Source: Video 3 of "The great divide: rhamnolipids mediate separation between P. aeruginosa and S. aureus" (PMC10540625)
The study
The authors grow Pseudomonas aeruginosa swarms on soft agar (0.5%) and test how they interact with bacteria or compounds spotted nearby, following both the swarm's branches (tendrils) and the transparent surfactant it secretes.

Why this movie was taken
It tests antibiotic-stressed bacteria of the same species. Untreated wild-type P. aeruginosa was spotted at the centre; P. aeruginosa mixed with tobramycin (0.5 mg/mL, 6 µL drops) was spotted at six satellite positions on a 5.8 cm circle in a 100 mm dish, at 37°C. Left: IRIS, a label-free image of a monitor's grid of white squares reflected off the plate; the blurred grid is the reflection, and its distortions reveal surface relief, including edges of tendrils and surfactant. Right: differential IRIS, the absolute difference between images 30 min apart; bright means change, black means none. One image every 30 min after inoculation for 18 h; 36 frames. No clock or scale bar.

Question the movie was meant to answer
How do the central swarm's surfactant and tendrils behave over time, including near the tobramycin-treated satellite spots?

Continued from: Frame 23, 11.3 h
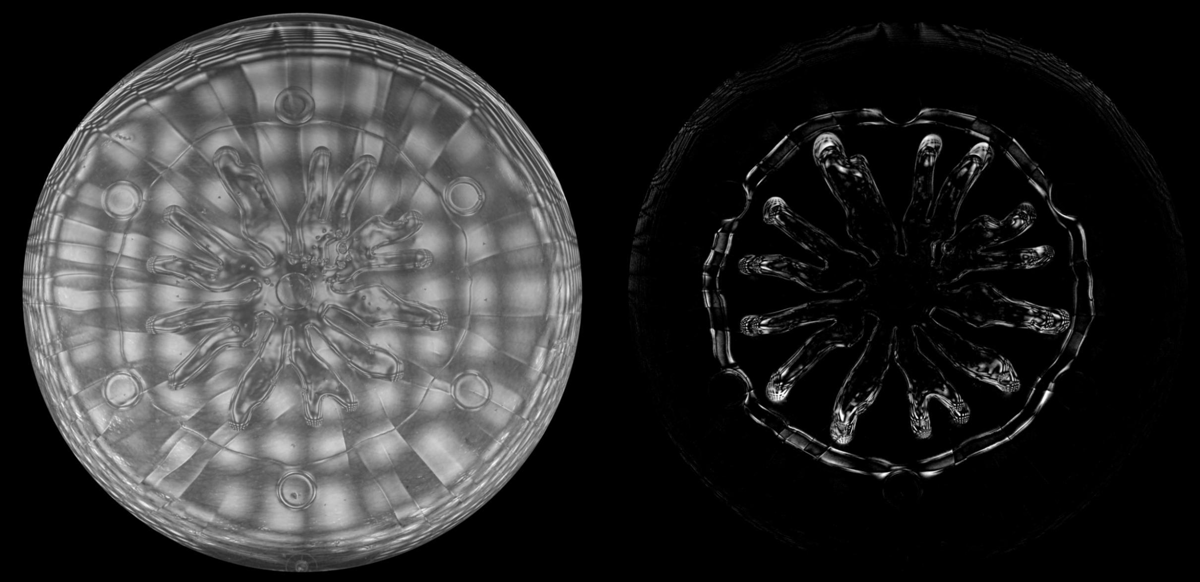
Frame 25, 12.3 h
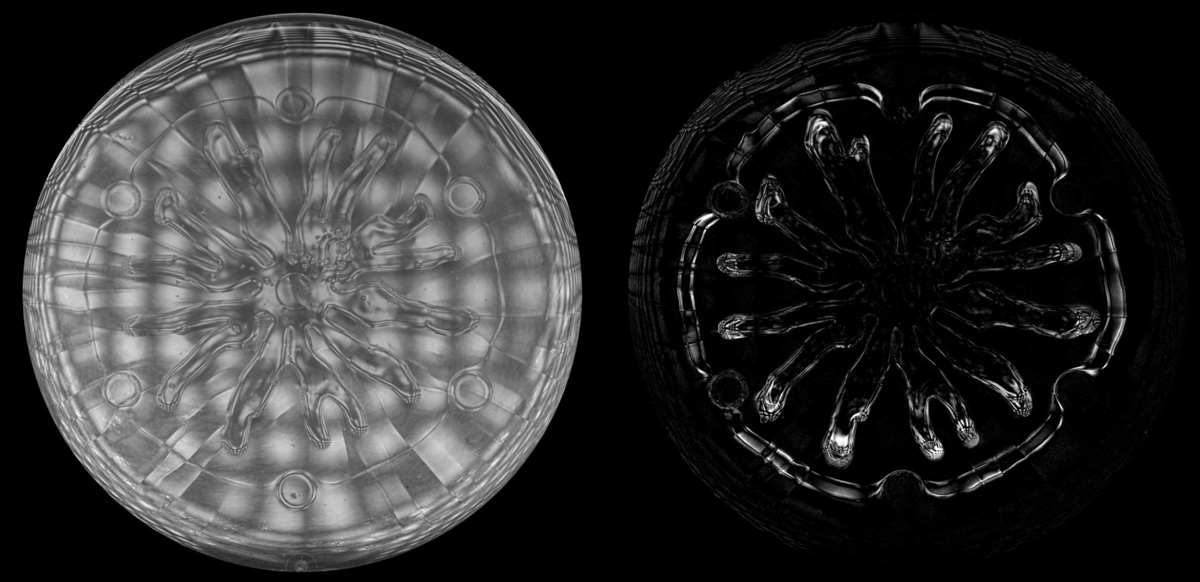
The swarm's two fronts are now responding to the treated satellites: the film passes around them, and nearby tendrils begin to turn away. In the gaps the surfactant edge gains about 2 mm per half hour, but it stays attached at the satellite rims, so the shallow indentations have become deep bays. The two left satellites light up as rings once the film meets them, probably from wetting rather than growth.

The upper-left and upper-right tips, about 2–3 mm from the nearest rims, swing toward the top of the plate. The lower-left tip veers downward, and one tip beside the top satellite slants away, whereas those aimed at gaps run straight. The turning comes within about an hour of the bays, so a diffusing signal such as PQS could act on the cells, or altered surfactant flow could carry the tendrils, as proposed for this species (PMC10327653). Tobramycin alone is less likely: in a companion movie, tendrils ran straight up to and across *S. aureus* spots given the same dose.

The large upper-left tendril also sprouts a side branch.

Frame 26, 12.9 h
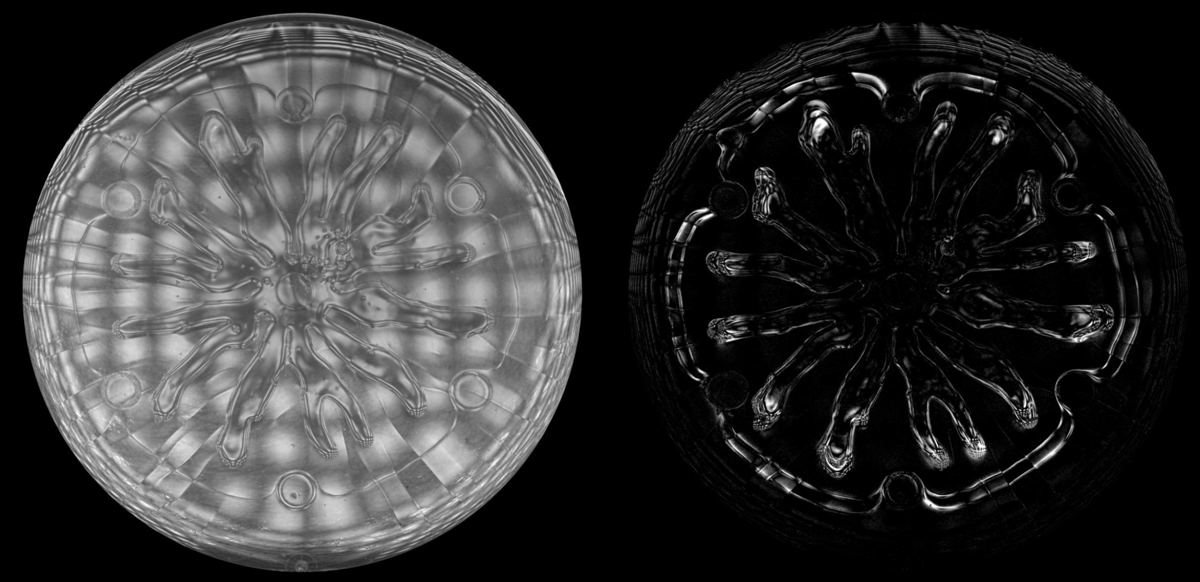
The swarm is now veering away from treated satellites on more sides, while its surfactant film wraps further around them. The lower-right tip turns more steeply downward, away from its nearest satellite, and the fork lobe beside the bottom satellite slants away, even though this brings it closer to its sister lobe. The upper flank tips keep heading toward the top of the plate. By contrast, the left and right pairs aimed at gaps run almost straight, gaining roughly 1.7 to 2.5 mm. Such repeated, satellite-centred turning strengthens the case for a local cue. A quinolone stress signal fits, acting on the cells or through the surfactant, but this movie does not report any molecule.

The film still advances roughly 2 mm in the gaps and passes beside the satellites without closing behind them. Its edge also kinks at a small agar blemish on the upper left, so surface irregularities can pin it a little, but that does not show pinning alone makes the much larger bays. The satellites show no outgrowth, so whatever deflects the tips is not contact with spreading cells.

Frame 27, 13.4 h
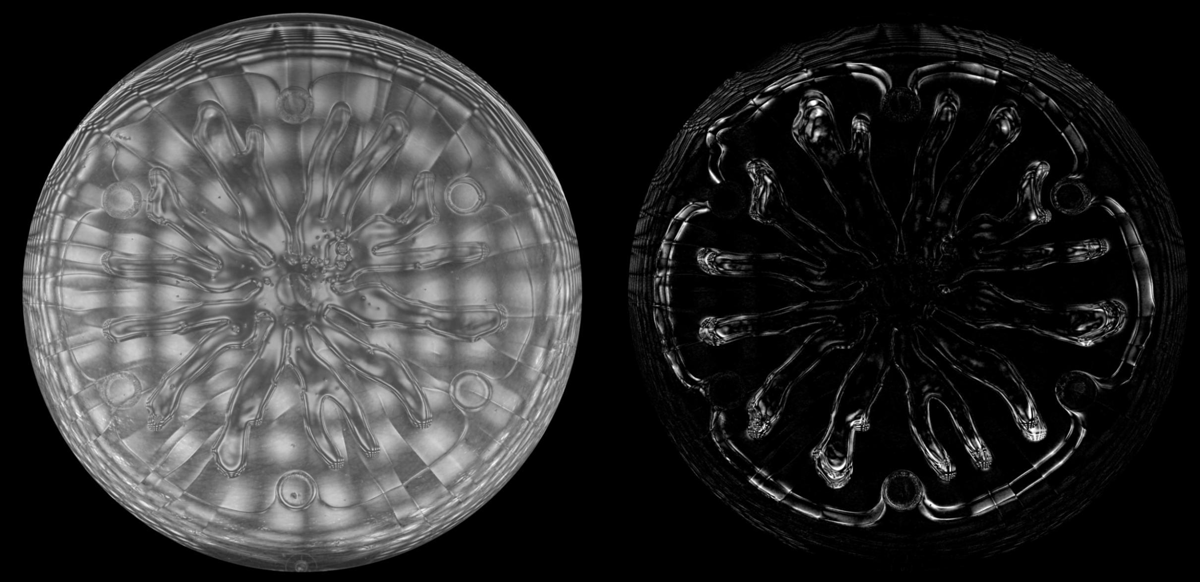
The swarm's tendrils are skirting the treated satellites rather than stopping beside them. The fork lobe is drawing up alongside the bottom satellite, about 3 mm from the rim, yet gains roughly 2 mm along its slanted course, in parallel with its sister. The lower-right tip also gains over 2 mm, so the bacteria are steered without losing speed there. That argues against general tobramycin inhibition. The lower-left tip is slower, nearer 1.3 mm.

The upper flank tips run closer, along the rims, and the bend of the upper-right tendril puts out a small bud toward its satellite. A side bud on the lower-left-central tendril grows about 1 mm into the opening beside the fork, probably filling space where any repellent is weak.

The surfactant advances about 2 mm in the gaps, and its contact line slides farther around the satellite rims, leaving only narrow necks on the outer side. Whatever resists wetting at the spots is therefore confined to them. Satellite rings brighten as they are wetted, but no treated colony spreads.

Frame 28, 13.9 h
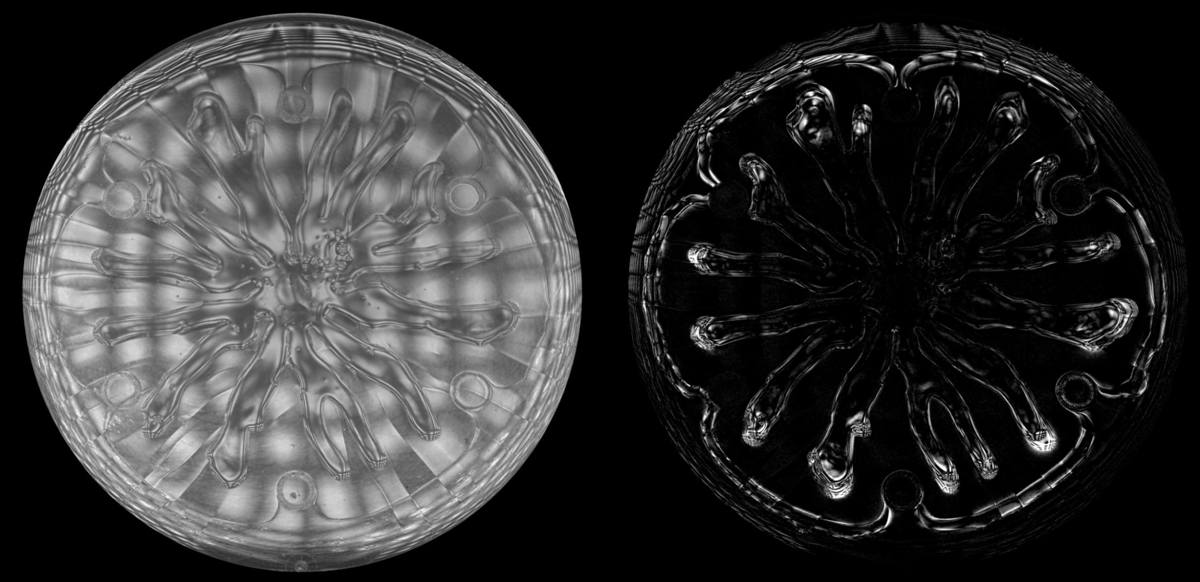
The swarm's surfactant film is nearing the edge of the dish and beginning to close behind the satellites, while the tendrils keep their detours. At the top satellite, the forward-looking differential narrows the unwetted neck to a millimetre or two; the bottom one stays wider. Film arms converging outside a treated spot show that no broad zone of agar repels surfactant, though a cue confined to the spot remains possible. The film's step shrinks to about 1.5 mm along parts of the bottom, perhaps because of the gel meniscus near the wall or a thinning supply.

The broad right-hand tendril now advances obliquely, its leading point on the side away from the satellite below it, though its near corner still creeps outward. The fork lobe draws level with the bottom satellite about 3 mm from its rim, gaining about 2 mm. By contrast, several left-flank tips gain nearer 1 to 1.5 mm, and the side bud adds almost 1 mm while its parent tip also advances, so neither obviously starves the other. The satellites show no outgrowth.

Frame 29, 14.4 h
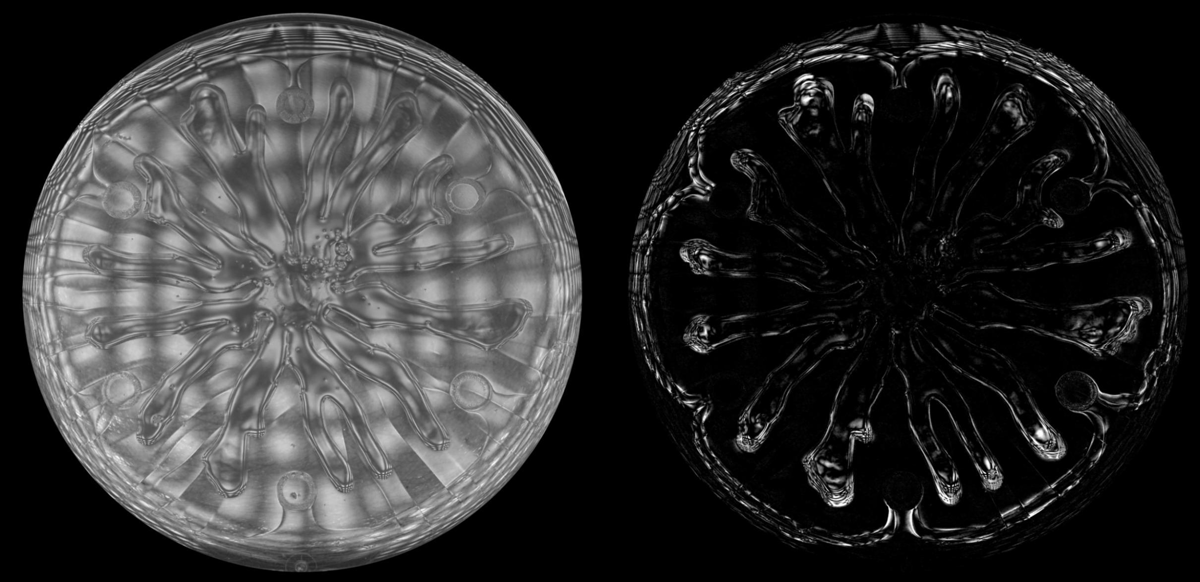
The swarm is outflanking the treated satellites: tips that had turned away are now bending outward again once past them. The upper-left tip arcs over its satellite and the upper-right tip creeps outward past its own, both with flanks only about 1–2 mm from the rims. That fits a short-range influence centred on each spot, for which a quinolone signal is a better candidate than the drug alone. Avoidance is not absolute, because the bud at the bend of the upper-right tendril keeps extending within 1–2 mm of that satellite's rim, running tangentially rather than into it.

The lower-right tip gains over 2 mm and both fork lobes about 1.7 mm, so motility remains strong. The side bud facing the bottom satellite also gains almost 1 mm.

The surfactant front slows near the wall as the top and bottom necks narrow further. The right-hand satellites' rings begin to dim after wetting, with no outgrowth, supporting wetting rather than growth.

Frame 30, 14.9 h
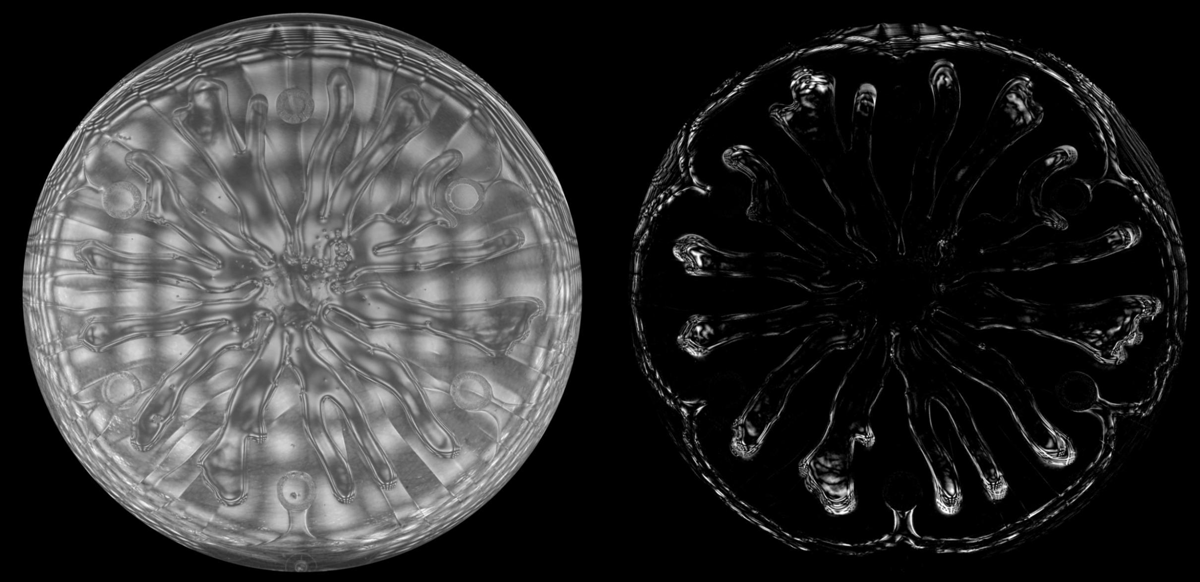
The swarm's surfactant has now closed behind two treated satellites, the top and the lower-left, while its tendrils, once past the spots, relax back toward outward growth. At both, the unwetted neck is gone and the film edge has detached from the rim to run continuously outside it; at the other four a narrow neck still touches the rim. Sealing behind a spot shows that the agar there can be wetted, so no lasting exclusion zone surrounds it. This does not decide between pinning and a local chemical effect, since in the same study's PQS movie the film also sealed behind PQS drops.

The inner fork lobe stops slanting away and heads nearly straight outward, gaining about 1.4 mm, against nearly 2 mm for the lower-right tip. That fits a short-range cue weakening beyond the satellite. The lobe's flank lies about 3 mm from the rim.

The broad right-hand tip breaks into several small lobes, probably because its wide front is unstable. Even its satellite-side corner moves obliquely outward past the spot. The side bud gains under 0.5 mm and the old colony is now quiet, so activity is concentrated at the tips. No satellite spreads.

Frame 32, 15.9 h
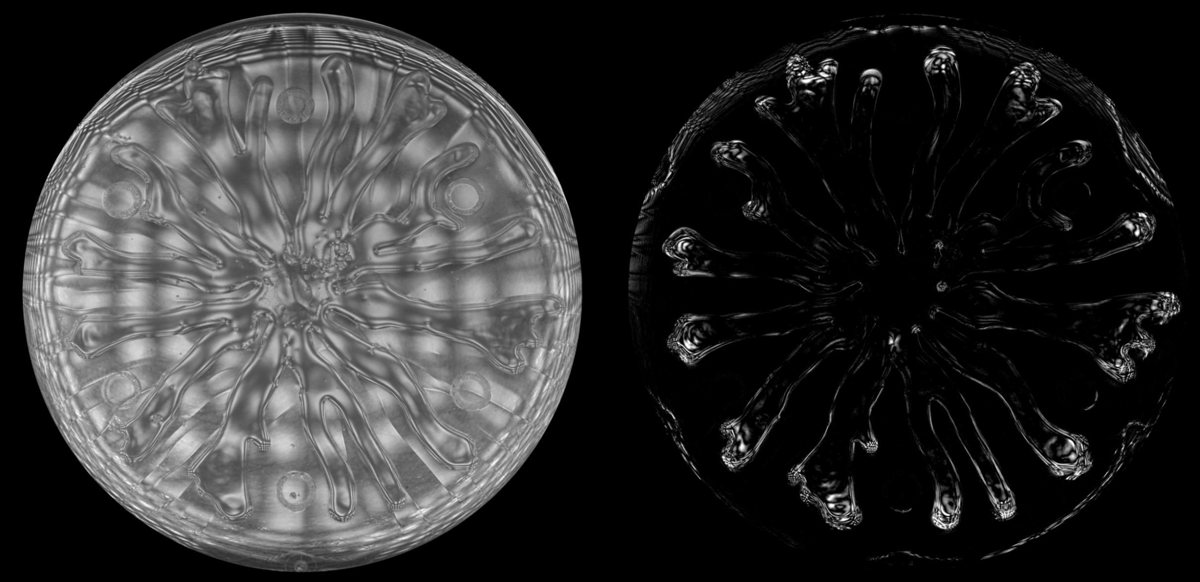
The swarm's surfactant has now wetted nearly the whole dish, including behind all the treated satellites, so growth is left mainly to the cell-bearing tips. The upper-left neck seals without trace, while the bottom and both right-hand necks shrink to thin arcs on the outer rims, and the front goes quiet along most of the wall.

The tendrils keep advancing into the wetted agar, though some slow: the lower-right tip falls to about 1.2–1.3 mm per half hour and the lower fork's inner lobe to about 1.1, while its outer lobe holds near 1.5. Many tips now widen and sprout lobes, notably the large upper-left, upper-right and broad right-hand tendrils, probably filling the widening gaps.

Avoidance stays short-range and is weakening. The lower-right tip bulges a little toward the space beyond its satellite, and a bud on the upper-left tendril pushes to within about half a millimetre of its satellite's rim, whereas the upper-right bud quiets. The satellites show no outgrowth. Small foci flare at some tendril bases from about 15.4 h, probably marking local fluid rearrangement.

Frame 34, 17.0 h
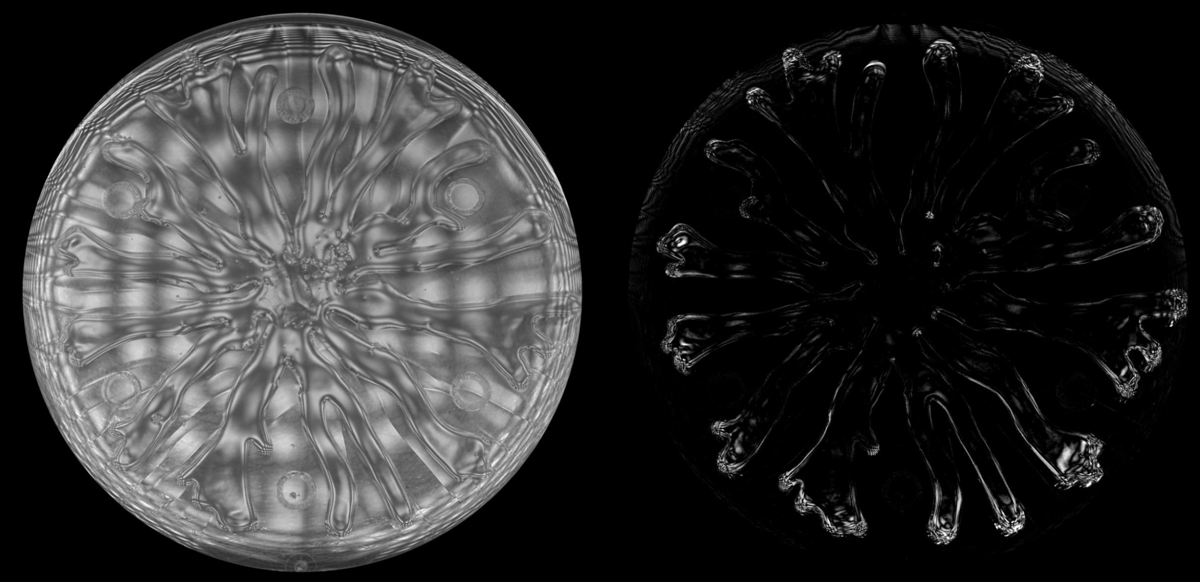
The swarm's surfactant has finished spreading, so the cell-bearing tendrils now supply almost all the change. The front is quiet along the wall, and the thin arcs behind the bottom and right-hand satellites have all but gone, so the film's hold-up at the spots was temporary.

The tips still move but mostly slow: the lower-right one and the lower fork's lobes now make only about 1 mm per half hour. Limited nutrients, crowding or thicker liquid near the wall could contribute. Fronts flare instead, and the large upper-left tendril resolves into three active lobes.

Lobes now enter space beyond the satellites. The broad right-hand tendril's near lobe moves about 2.5 mm around the outside of its satellite as the opposite corner of the lower-right tip flares toward it. A lower-left lobe grows within about 2 mm of a rim. Most tellingly, the bud on the upper-left tendril reaches the margin of its satellite before fading, while the upper-right bud quiets. The cue is thus short-range and no longer keeps every tip out, perhaps because it has been spent or diluted. No satellite spreads.

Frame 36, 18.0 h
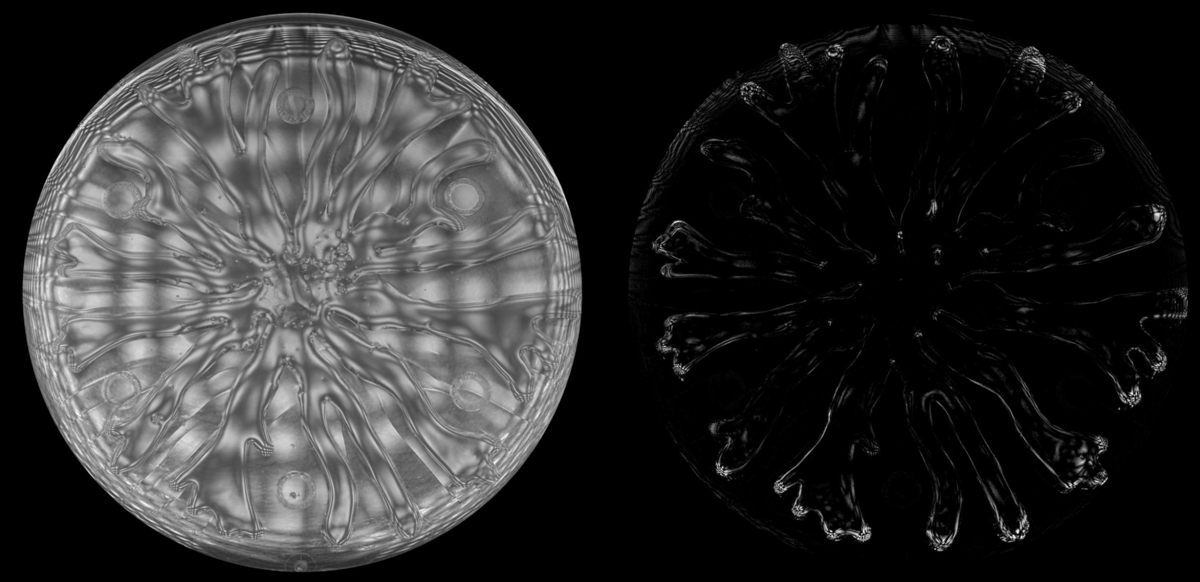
The swarm is winding down, with its tendrils still creeping outward but more slowly. The lower-right tip falls to roughly 0.5 mm per half hour or less and the lower fork's lobes to 0.5–0.7, while clefts stay nearly still. Several fronts are now at the wall, where the meniscus and finite agar probably block them. The upper-left and upper-right tips also dim well short of it, so depleted nutrients, fluid loss or a shift toward sessile growth may contribute. A few bright foci at tendril bases suggest local fluid rearrangement there.

The broad right-hand tendril's near lobe slows to about 0.7 mm per half hour, and the facing corner of the lower-right tip barely advances, leaving about 6–7 mm open between them. The buds beside the upper satellites are almost silent, and no satellite has spread.

Overall, the surfactant was held at the spots for several hours before closing behind them, and most tendrils steered around them, although one late bud reached a margin. That supports a short-range influence acting on cells, surfactant or both. A quinolone stress signal fits best, since a companion movie shows tendrils crossing *S. aureus* spots given the same tobramycin dose, but no frame here reports the molecule.

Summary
Untreated *P. aeruginosa* built a two-layered swarm: a thin surfactant film, probably quorum-driven rhamnolipids and HAAs, ran ahead of domed, liquid-rich tendrils that presumably carry the cells. The centre showed no spreading until about 3 h, when a ragged colony edge broke out. From about 4.6 h the film advanced separately, and by 6.2 h eight or nine tendrils had budded behind it. Growth was concentrated at the tips, which split to give about fourteen tendrils by 10.3 h.

The film gained about 1.5 to 2 mm per half hour and reached the treated satellites at about 11 h. It was held at their rims, passed around them, and sealed behind the top and lower-left ones by 14.9 h and all six by about 16 h, the last traces fading by about 17 h. From about 12 h nearby tendrils turned aside, then bent outward again once past. By 18.0 h the tips had slowed, some at the wall. The tobramycin-treated satellites never visibly spread.

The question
The movie answers this clearly for what the swarm does, but only partly for why. The surfactant spread nearly circularly, was indented only locally at the satellites from 11.3 h, then closed behind them. Pinning at the drop margin alone is a weak explanation, because in the same study's PQS movie the film passed a PQS-free drop without a bay but was indented at PQS drops. The tendrils aimed near satellites veered away at 12.3 to 13.9 h, leaving gaps of about 1 to 4 mm, while those aimed at gaps ran nearly straight. Late on, one upper-left bud reached a satellite's margin (about 17 h), so avoidance is short-range and incomplete. Tobramycin alone is an unlikely cue, since tendrils in a companion movie crossed *S. aureus* spots given the same dose. Antibiotic-stressed *P. aeruginosa* is known to over-produce PQS, which repels tendrils (PMC10540860), so a stress signal fits. This movie reports neither the molecule nor whether it acts on the cells or through surfactant flow (proposed in PMC10327653).

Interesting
First, tip splitting kept neighbouring tips about 7 mm apart near 9 h, while clefts stayed almost still. A fluid instability or mutual repulsion could set this spacing. I am fairly sure of the pattern, not the cause. Varying agar wetness or rhamnolipid level (inducible *rhlA*) and measuring spacing would test it.

Second, the film's bays (11.3 h) came before the tendrils turned (about 12 h), and late lobes entered the space behind the satellites (15.9 to 17.0 h). Deflected surfactant flow may steer the tendrils, or both may answer one steep, fading cue. My confidence is moderate. Test tobramycin-only spots, treated *pqsA* mutants and a tobramycin-resistant swarm, and map PQS and surfactant flow near the spots.

Third, small foci at tendril bases flared from about 15.4 h, the strongest lasting 1 to 2 h, while the old colony was quiet. They could mark fluid draining back or local lysis; fluid movement is likelier, with low confidence. Track fluorescent cells and beads there, with a dead-cell stain.

